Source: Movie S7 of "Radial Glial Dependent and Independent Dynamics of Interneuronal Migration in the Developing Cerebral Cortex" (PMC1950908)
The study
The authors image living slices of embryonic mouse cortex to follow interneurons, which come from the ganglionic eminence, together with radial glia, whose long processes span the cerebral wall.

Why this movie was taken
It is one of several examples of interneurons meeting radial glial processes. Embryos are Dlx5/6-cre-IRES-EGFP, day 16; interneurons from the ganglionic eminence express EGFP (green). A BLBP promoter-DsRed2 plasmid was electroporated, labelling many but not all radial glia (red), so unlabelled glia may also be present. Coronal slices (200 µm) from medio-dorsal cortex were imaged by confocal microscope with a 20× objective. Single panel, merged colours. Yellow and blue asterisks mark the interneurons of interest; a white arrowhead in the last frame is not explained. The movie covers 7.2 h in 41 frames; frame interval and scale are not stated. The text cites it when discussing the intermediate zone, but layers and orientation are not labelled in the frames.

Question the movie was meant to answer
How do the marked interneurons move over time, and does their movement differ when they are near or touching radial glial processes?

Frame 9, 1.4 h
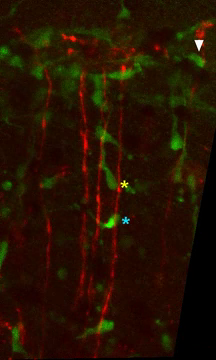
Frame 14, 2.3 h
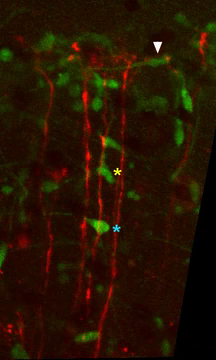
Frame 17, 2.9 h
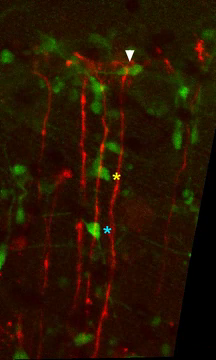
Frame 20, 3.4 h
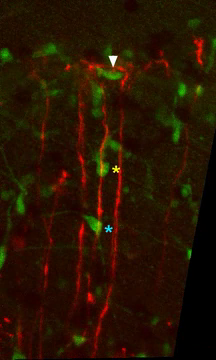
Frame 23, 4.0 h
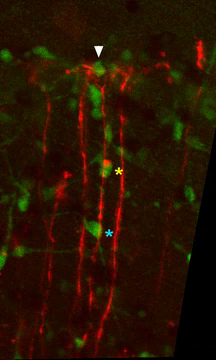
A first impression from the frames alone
A radial glial process bends while interneurons sit on it and straightens after the bridging cell leaves. Seen: the middle process is nearly straight for the first hour. From about 1.4 h it has a sharp lateral kink just pial to the bridging interneuron, which straddles it. The kink lasts to about 3.6 h and is largely gone by 4.3 h, after the bridging soma has moved off. Inference: interneurons may pull or push glial processes, so contact would be mechanical in both directions and the glial scaffold would not be a passive rail. The notes treat the glia as fixed. An unlabelled cell pushing the fibre, or a change of focal depth, could also explain it.

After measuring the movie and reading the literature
A glial fibre kinks as one interneuron crosses
In a living slice of embryonic mouse cortex, one thin radial glial fibre bends sideways by a few pixels while one interneuron crosses it and straightens about two hours later, but two other interneurons touching the same fibre do not bend it, so the cause remains untested.

First, what could not be tested: there is no z-stack, no label for the dark neighbours and no cut to look for recoil. The one extra test available, other contacts on the same fibre, went against a general rule.

What is seen is one episode. Of three radial glial processes traced, the middle one bends. Its sideways deviation is 1.1 px in frames 1-6, rises to 4.1 px by frame 10, averages 3.35 px in frames 8-20 and is back to 1.1 px at frame 23. The right neighbour does not share the onset; the left one was bent from the start. Artificial bumps were recovered, so the measure works.

Close up, the bend is an S: a notch facing a dim round green body, and a bulge just pial to the bridging interneuron. That soma passes from left to right of the fibre between frames 8 and 9, as the kink rises in the same direction. The kink collapses in frames 20-23 as the cells rearrange. Release starts while green cells still touch the fibre, so 'after the cell leaves' is only roughly right.

The timing suggests that crossing cells displaced a flexible fibre, which I put at about 0.4 for this event. Much speaks against a wider claim. Only 1 of 3 contacts on this fibre bends it: the yellow-cell site stays at 1.0-1.2 px and the blue-cell site at 1.6-1.7 px, although the blue soma also crosses. The kink does not grow as the bridging soma moves further right. Bends of 2.0-2.9 px return in frames 28-33 with no bridging cell. Unlabelled neurons could have pushed (about 0.3). Radial shortening of the slice may contribute, but continues after the kink has gone. A focus change is less likely but not excluded.

In five other movies there is no clean repeat. In S3 a fibre straightens as its interneuron leaves, but was bent before it came. In S4 cells ride a fibre without an evident kink.

The source paper counts how interneurons behave and does not mention process bending in its text or in Figs 1, 2, 3, 8 and S1. That a soma can push radial glial processes, which recoil, is known near the ventricle (PMC5931692). What remains is one possible instance with an interneuron, cause unproven: a modest result.

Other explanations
1. Unlabelled cells push the fibre (about 0.3). For: only Dlx5/6 cells are green and most neighbours are dark; labelled contact alone is not enough (2 of 3 contacts give no bend); bends return in frames 28-33 without the bridging cell. Against: timing and site match the green crossing. Not excluded.
2. Buckling as the slice shortens radially (about 0.15 as main cause; plausible contributor). For: the pial band moves down 10 px by frame 15 and 27 by frame 41, a deeper band 8 and 16. Against: that difference grows from 6 to 11 px between frames 21 and 41 after the kink has gone, and R does not bend in step. Band shifts carry about 1-2 px error.
3. Focal-depth change or oblique cut (about 0.1). For: M brightens from about 75 to 112 in frames 7-17; rigid jumps at frames 17-18; no z-stack. Against: the fibre stays continuous over about 75 px and the kink grows smoothly and holds its place for 13 frames.
4. Remodelling by the glial cell itself (about 0.05). No direct evidence for or against.

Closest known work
PMC5931692 (opened, passages) is nearest: in embryonic mouse cortex a rounding mitotic soma laterally pushes neighbouring radial glial apical processes, which recoil; it also says such fibre-like processes are flexible and can be bent. Same: a soma reversibly displaces glial processes. Differs: apical processes within 10 um of the ventricle and dividing progenitors, with mechanical experiments. Left as new: one possible instance involving a basal-side process and a migrating interneuron, without mechanical proof.
PMC12140228 (not opened; abstract opening): adult neuroblasts modify the shape of astrocytes. Same: migrating neurons reshape glia; differs: adult, astrocytes, not a guide fibre.
PMC7822038 (opened, word search): review of the radial glial basal process as guide; says it makes dynamic extensions; passages returned say nothing on bending by neurons.
PMC1950908 (source, opened). Searches found no report of interneurons bending a radial glial process; they match titles and abstracts of open papers only.

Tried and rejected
General claim that contact bends fibres: rejected on 1 of 3 contacts on M and 0 clean repeats in 5 movies. Global drift and rigid jumps: present, but R does not bend in step. Repeated frames: no exact duplicate. Tracing noise: injected bumps recovered; a first tracer jumped fibres at frame 14 and was replaced. Compression as sole cause: kink lost while it continues. S3 as a clean repeat: the bend predates the soma. Not used: R values in the yellow-site window (the yellow asterisk lies in the red channel there), S4 frames 19 and 39, R frame 31, as likely trace errors. The blue-site trace is weaker because M fades near y 240.

